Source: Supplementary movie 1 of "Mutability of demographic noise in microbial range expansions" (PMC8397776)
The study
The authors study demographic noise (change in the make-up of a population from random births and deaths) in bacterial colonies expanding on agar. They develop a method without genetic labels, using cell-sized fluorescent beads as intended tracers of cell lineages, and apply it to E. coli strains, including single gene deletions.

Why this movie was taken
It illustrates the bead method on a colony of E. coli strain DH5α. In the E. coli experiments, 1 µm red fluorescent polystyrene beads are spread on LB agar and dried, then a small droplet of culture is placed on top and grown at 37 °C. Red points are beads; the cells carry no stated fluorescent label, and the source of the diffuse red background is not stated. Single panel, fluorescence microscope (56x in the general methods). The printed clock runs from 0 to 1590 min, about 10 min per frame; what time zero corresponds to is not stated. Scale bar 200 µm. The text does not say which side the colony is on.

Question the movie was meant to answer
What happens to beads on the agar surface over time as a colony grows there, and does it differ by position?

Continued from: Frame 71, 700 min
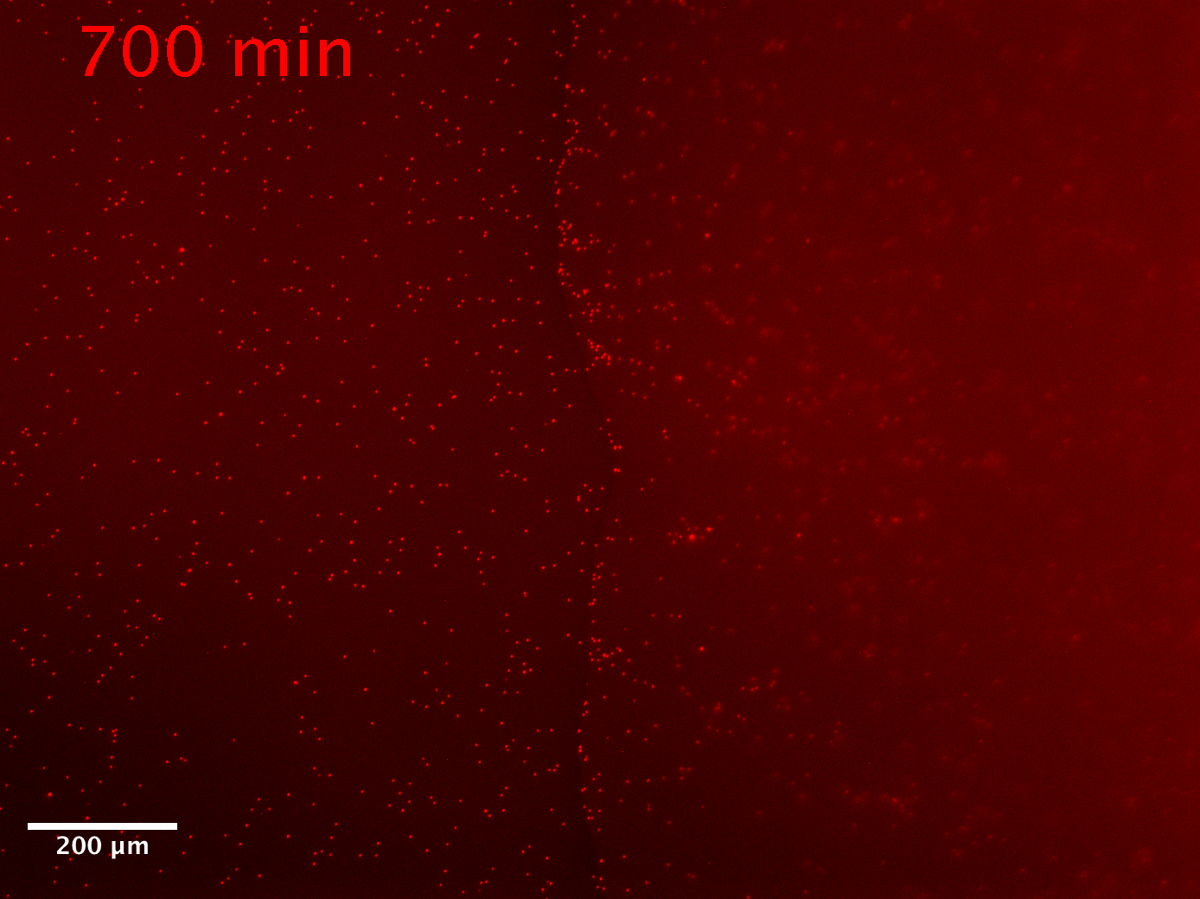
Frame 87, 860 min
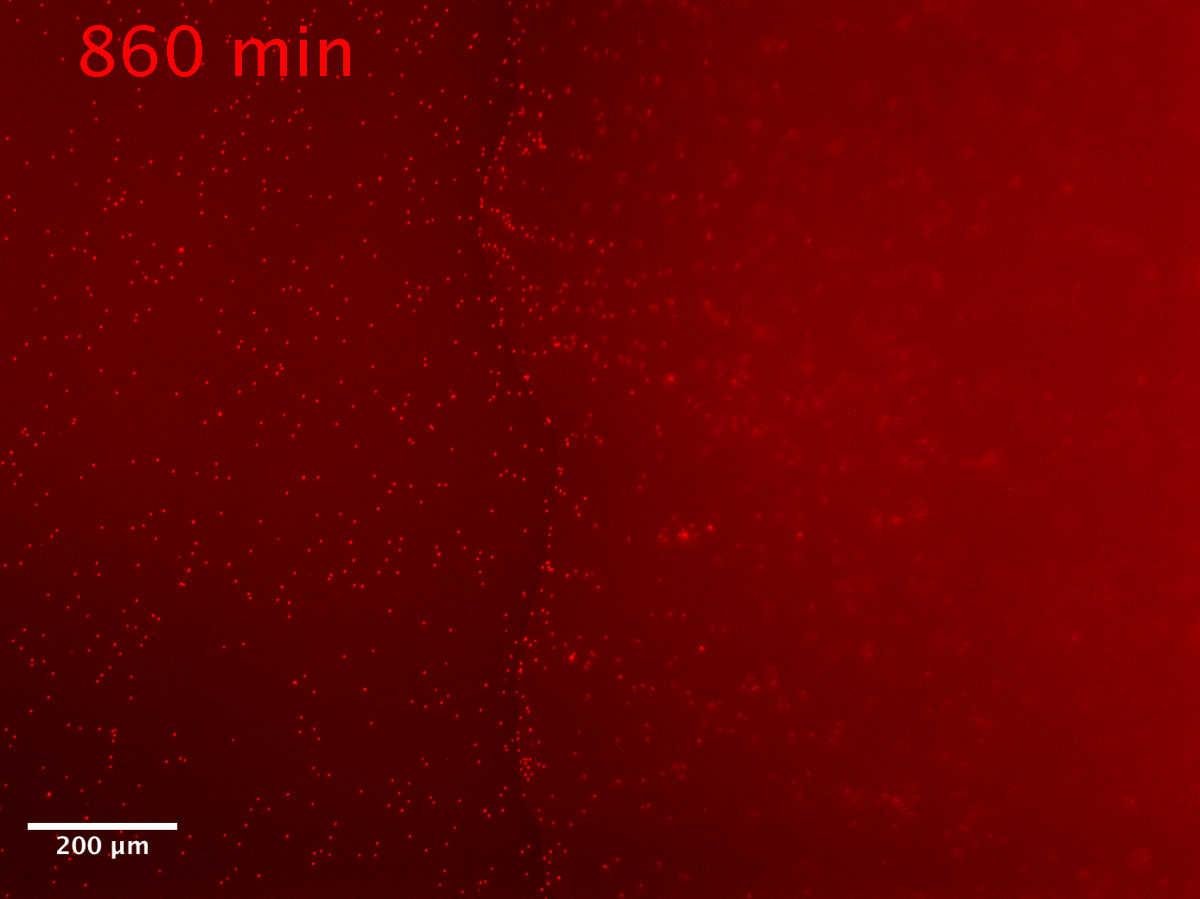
The colony's front keeps advancing by growth, but the upper sector is pulling ahead and sharpening into a blunt bulge. Its tip gains about 95–100 µm in 160 min, against roughly 80 µm on the lower flank and 70–75 µm in the bay (0.45–0.6 µm/min). The tip still moves almost as fast as the colony did at the start, whereas its neighbours have slowed, so the bulge arises less from faster growth there than from slower growth beside it. The bay deepens a little relative to the lower flank and more relative to the bulge. In expanding colonies generally, a protruding sector widens its lineages at the neighbours' expense, though unlabelled cells cannot show that here.

More beads leave the growing layer. The clump beside the bay, which kept up until 700 min, moves only about 50 µm, mostly before 780 min, and now sits well inside the rim. A lower clump also lags, and beads behind the bulge tip stretch into an inward-trailing row.

Inner beads sharpen slowly up to 820 min, then blur at once at 830 min, as focus drifts upward and is reset onto the agar. Compared with the previous reset, the same inner places are blurrier at equal agar focus, again as expected if the colony there has thickened.

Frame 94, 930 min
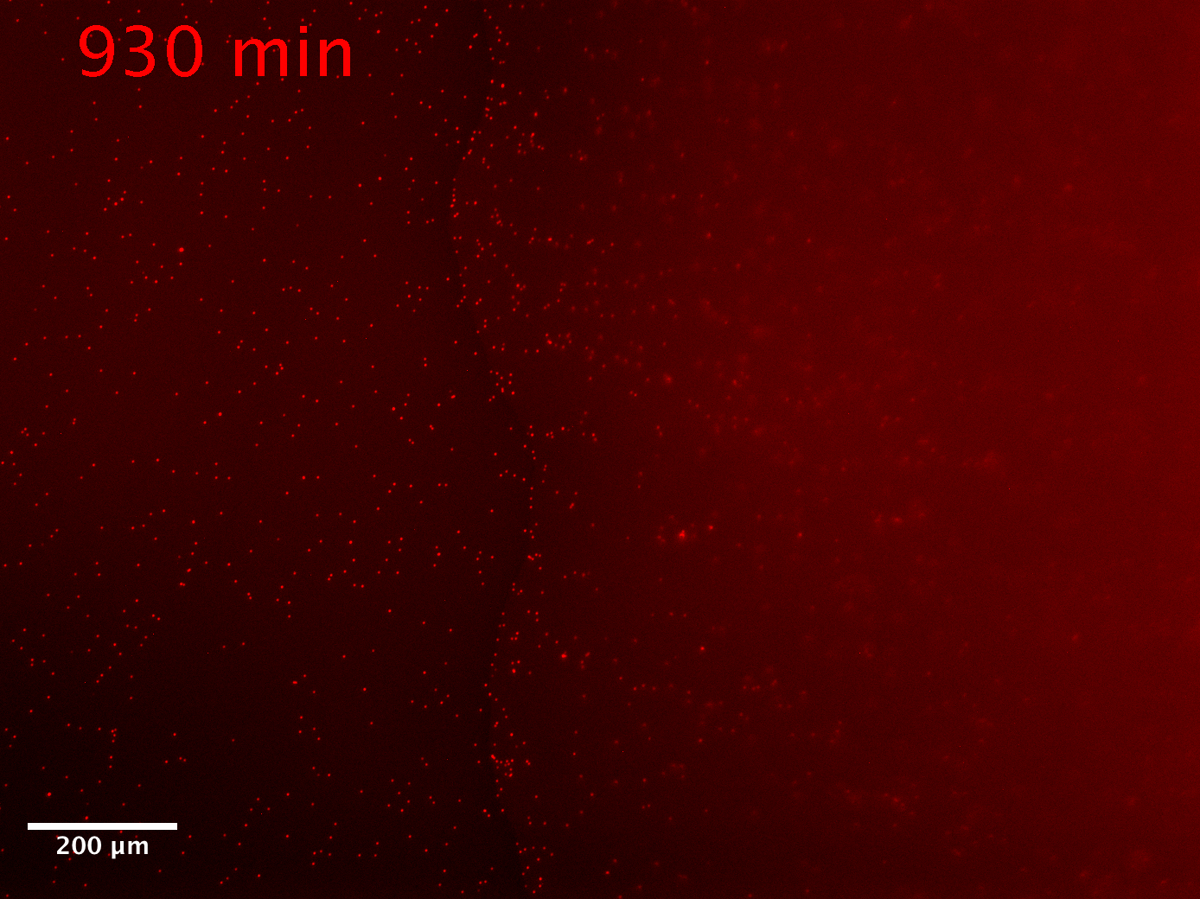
The colony's edge cells keep growing and dividing, and the bulge goes on gaining slightly on its neighbours. Its tip advances about 40 µm in 70 min, the lower flank about 35 µm and the bay about 25–30 µm (0.4–0.6 µm/min). The bulge extends its lead by only some 5–10 µm, a gradual divergence rather than a runaway sector.

Beads just behind the bulge tip show how quickly a place at the front is lost. At 860 min the outer end of the inward-trailing row sat roughly 15 µm behind the rim. It then moves only about 10–15 µm, and the gap grows to about 55 µm. A file of beads at the very edge meanwhile travels with the tip. Once a bead lags it gets less push and lags further, as cell lineages probably would, but beads at the same distance from the rim do not all share one fate. Some are overrun while immediate neighbours are carried, so grip on the agar or height within the colony probably matters too.

Between the bulge and the bay, the rim reaches scattered agar beads and gathers them into a small cluster. The lower clump already left inside creeps only about 10 µm.

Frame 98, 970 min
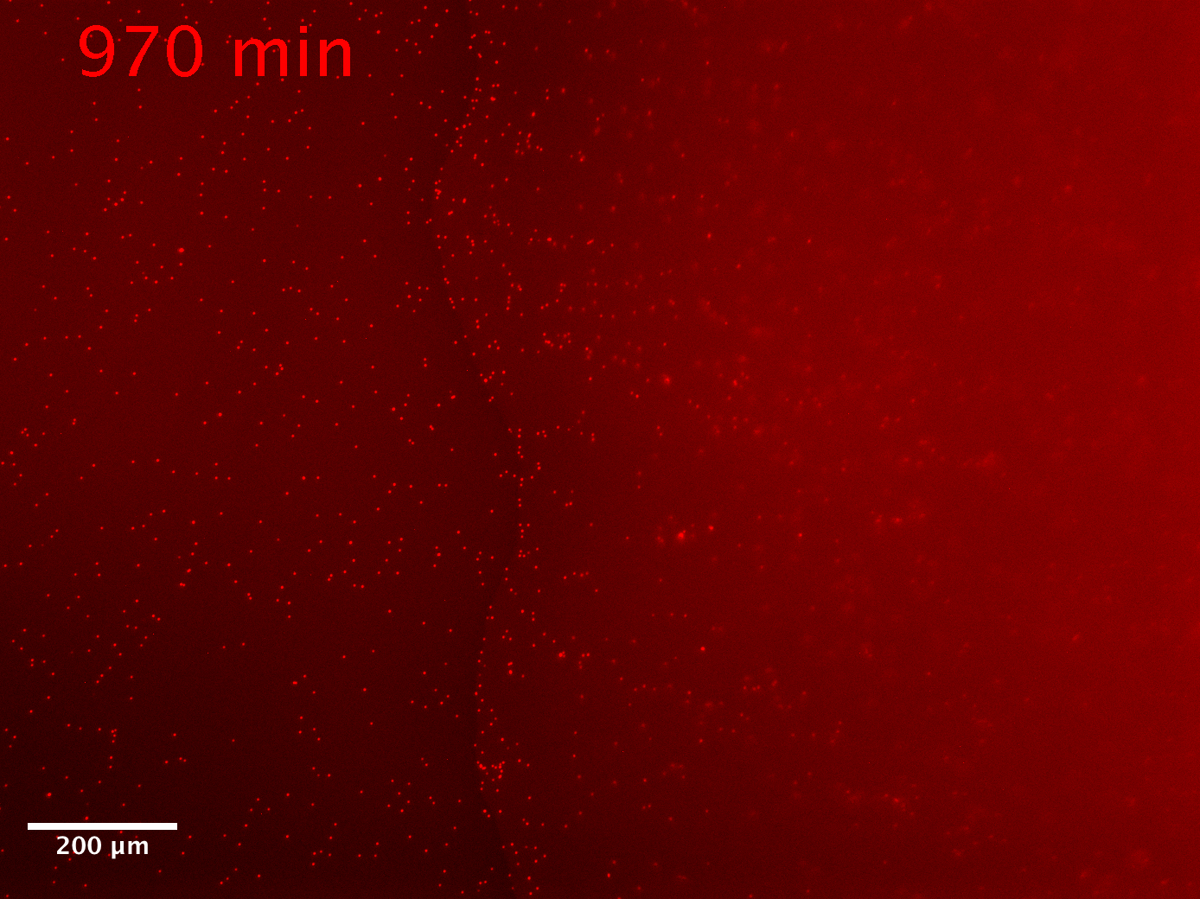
The colony's edge cells keep the front moving at close to the previous pace. The rim at the bulge tip gains about 20–25 µm in 40 min (roughly 0.55 µm/min), while the bay and the lower flank gain about 12–20 µm. With steps this small one interval proves little, but it continues the same trend: the tip's lead over the lower flank has grown by about 10 µm since 860 min.

The bay now shows a loss from the front beginning. A file of beads that sat almost on the edge keeps its line but appears to trail the rim slightly, probably because its beads are slipping into slower-moving cells. An inward-trailing row beside it stretches: its outer end advances with the file while its inner end stays fixed, which again places outward motion in a thin rim layer.

Beads left behind the bulge and those deep inside keep their positions. The deep interior brightens together with the agar side, so over this short interval most of the change is fluctuation rather than cell growth.

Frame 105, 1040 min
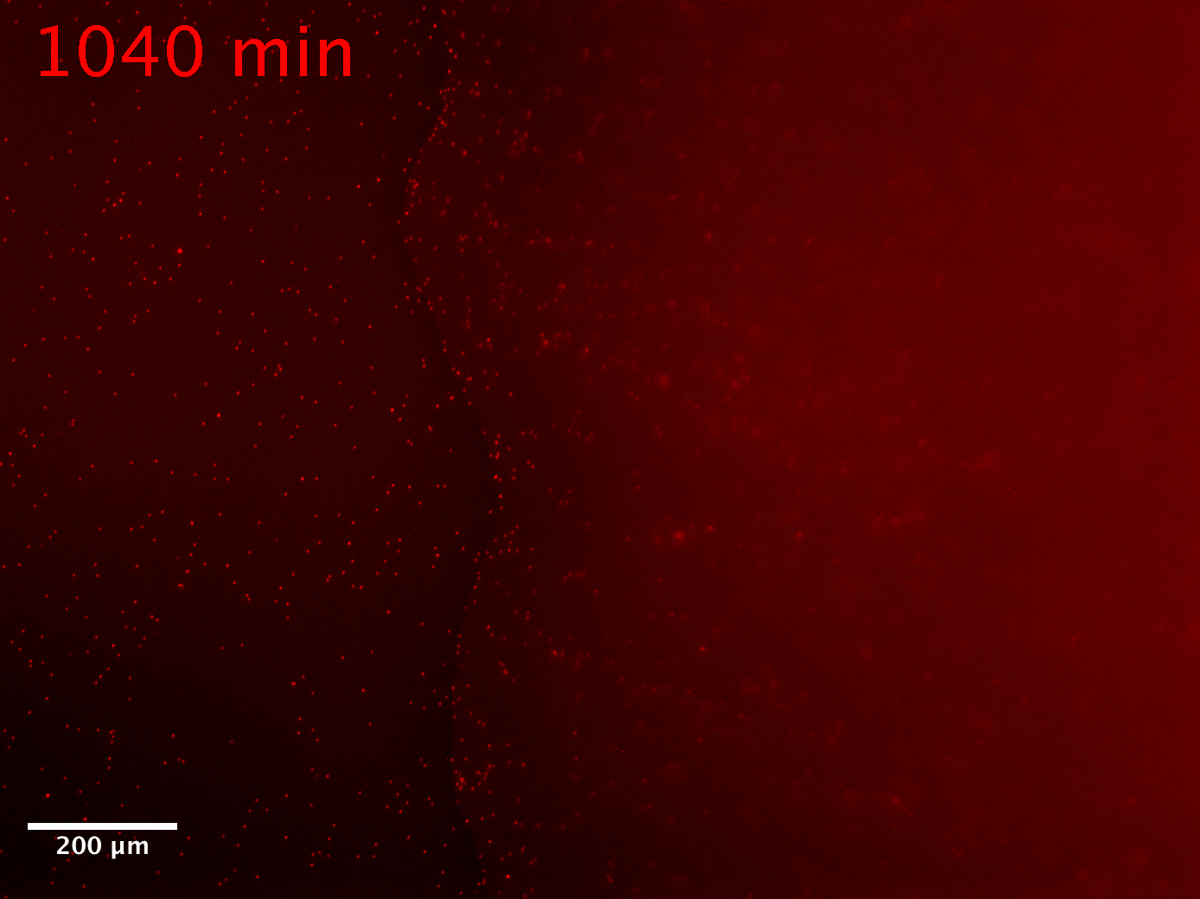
The colony's edge cells keep growing and dividing, and the front advances about 40 µm in 70 min at the bulge tip and about 30–35 µm on the lower flank and in the bay (0.4–0.6 µm/min). Outside the bulge this is clearly slower than the colony's early pace. The bulge still extends its lead a little in each interval, so its shape is being built slowly as well as inherited.

My reading that the bay's bead file was dropping out was only partly right. Its upper beads move with the rim and still sit at the edge, but its lower beads gain about half as much, scatter and fall behind. Neighbours in one file thus part company within two or three hours. They began at nearly the same distance from the edge, so chance differences in grip on the agar or in height among the cells may decide as much as distance does.

Beads at the bulge tip travel with the rim as it reaches nearby agar beads, while those stranded behind it stay put. The lower clump moves outward but spreads inward along its trailing side. Inner beads blur again in one step at 1020 min, when focus returns to the agar, so the blur itself is not a growth event.

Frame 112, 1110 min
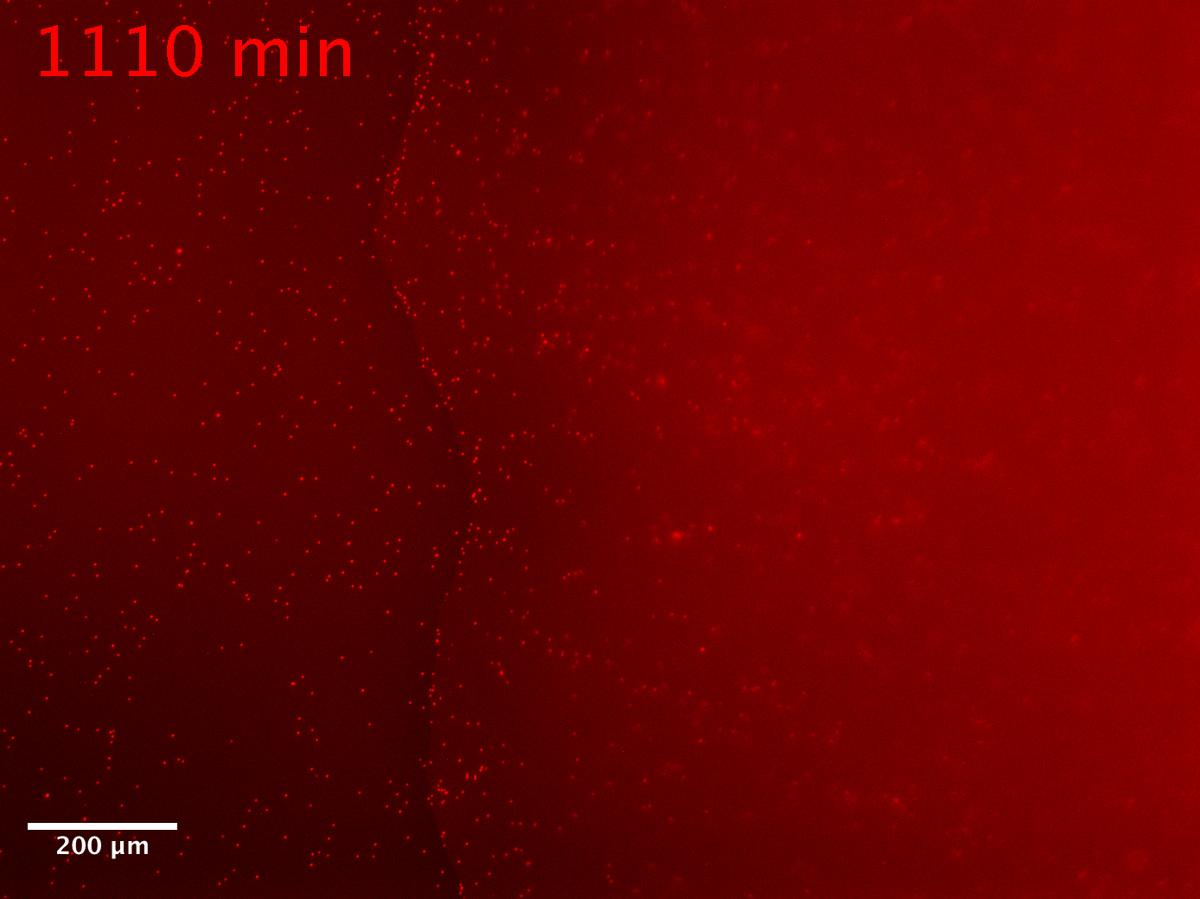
The colony's edge cells are still growing and pushing outward. The bulge tip gains roughly 35 µm in 70 min, against about 30–35 µm in the bay and about 30 µm on the lower flank (0.4–0.5 µm/min). The tip has now begun to slow as well, as its neighbours did earlier, so the sectors are becoming more alike. Its small leads have added up, however, and it stands about 20 µm further ahead of the lower flank than at 860 min.

The lower clump again shows how push falls with depth. Its outer beads travel about 25 µm with the rim while its inner beads barely move, so the group opens into an inward-trailing row. In the bay, the beads still at the edge advance with it, but those some 40 µm further in hardly move. Neighbouring lineages at these depths would probably separate likewise.

Deep beads hold their positions and look sharper again, as they do between resets whenever focus drifts up from the agar, so the change says nothing about colony thickness. The whole field also brightens abruptly, which says nothing about growth.

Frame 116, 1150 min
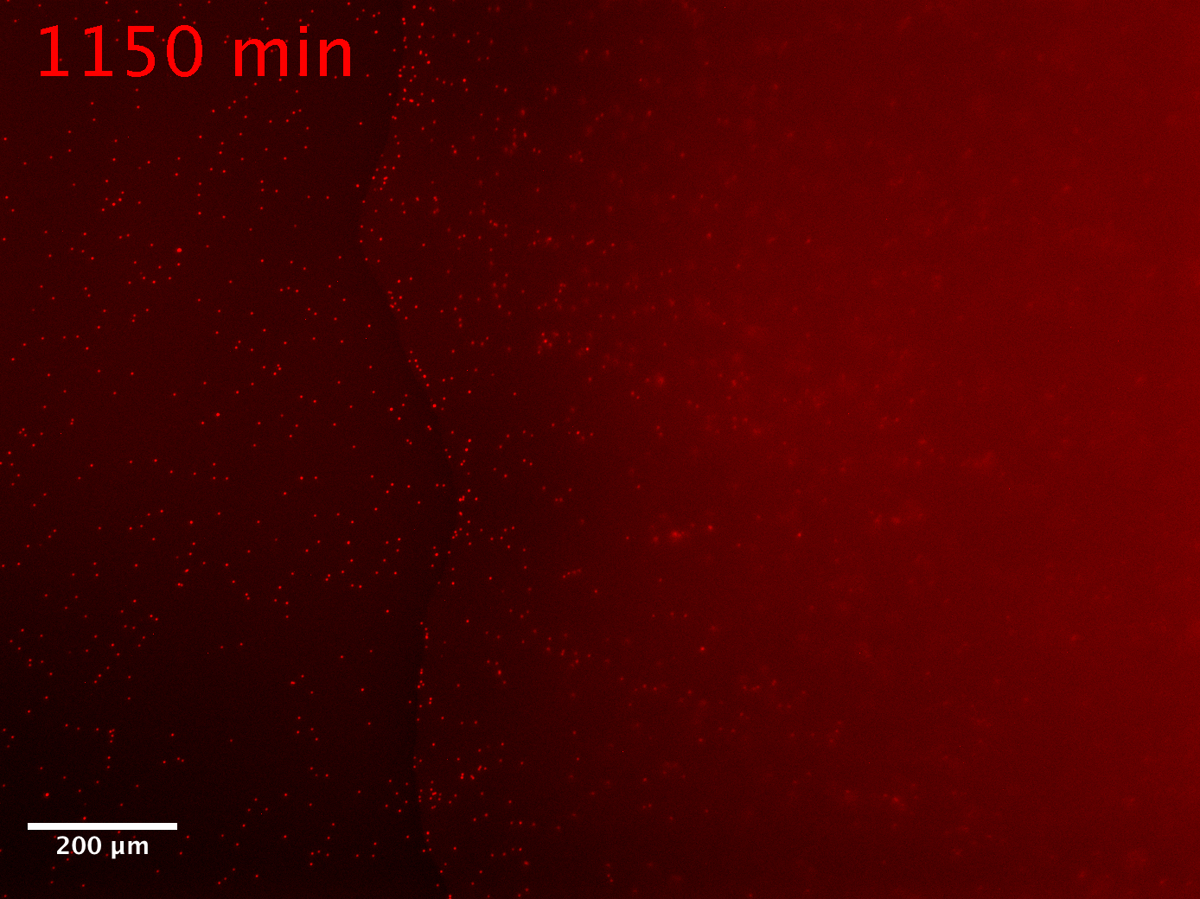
The colony's edge cells continue to divide and push outward: the rim gains roughly 20 µm in 40 min at the bulge tip and in the bay, and about 15–17 µm on the lower flank (0.4–0.6 µm/min). The bulge keeps its lead.

Taken over the whole movie, this pace is clearly below the initial 0.65–0.7 µm/min, and the decline came at different times along the front: first in the bay, then on the lower flank, last at the bulge. Nutrients running down in the LB or drying agar could each weaken edge growth or raise friction, but the movie cannot tell them apart. In other E. coli colonies on glucose agar, radial spread stays linear for about two days and is not nutrient-limited (PMC12106844), so depletion should not be assumed here.

On the lower flank, the rim carries its file of beads and reaches a previously still agar bead, while the nearby lower clump gains only about 10 µm and slips slightly behind. Beads stranded behind the bulge and deep inside stay put, so push remains confined to the rim. The dimming spans the whole field and says nothing about the cells.

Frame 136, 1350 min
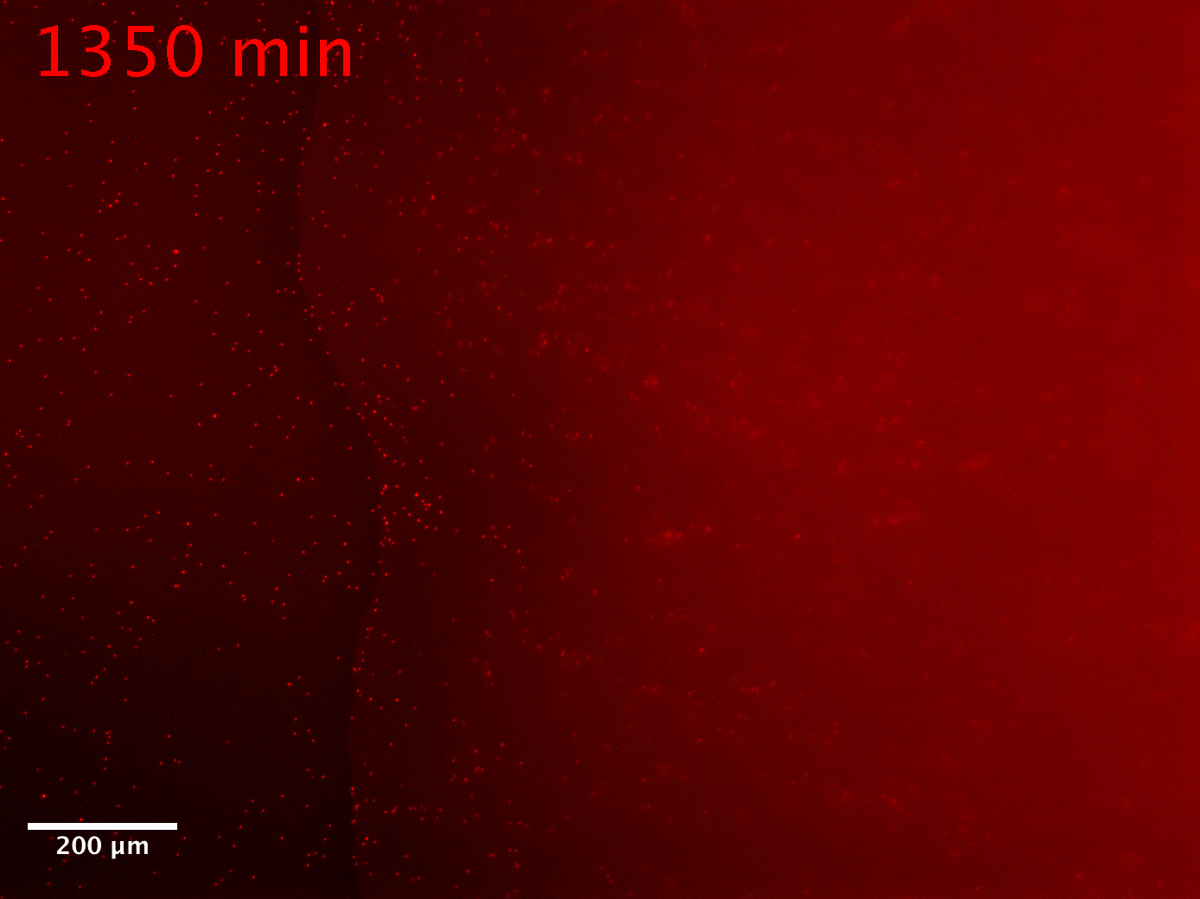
The colony's edge cells keep growing and pushing at a steady, reduced pace. Relative to still agar beads, the rim gains roughly 80–90 µm at the bulge tip, 90–100 µm in the bay and about 85 µm on the lower flank in 200 min (0.4–0.5 µm/min). The bulge has lost its speed advantage, and the bay is now clearly shallower, about 35 µm behind the lower flank instead of 50 µm. The central lag therefore does not feed on itself; local conditions there may have eased.

Beads at the bay rim stay fairly compact until about 1280 min, then spread into an inward-trailing cluster. Its outermost beads remain at the edge while others lie some 50–70 µm behind, as if the same falling push were pulling neighbours apart. The lower flank retains part of its file, but inner beads there fall behind.

The bulge rim thins to a sparse line of beads, about two thirds as many as at 1150 min, with most of its former beads left inside. Cells there must still be advancing the front, so its leading lineages now have few bead tracers. Deep beads remain essentially fixed.

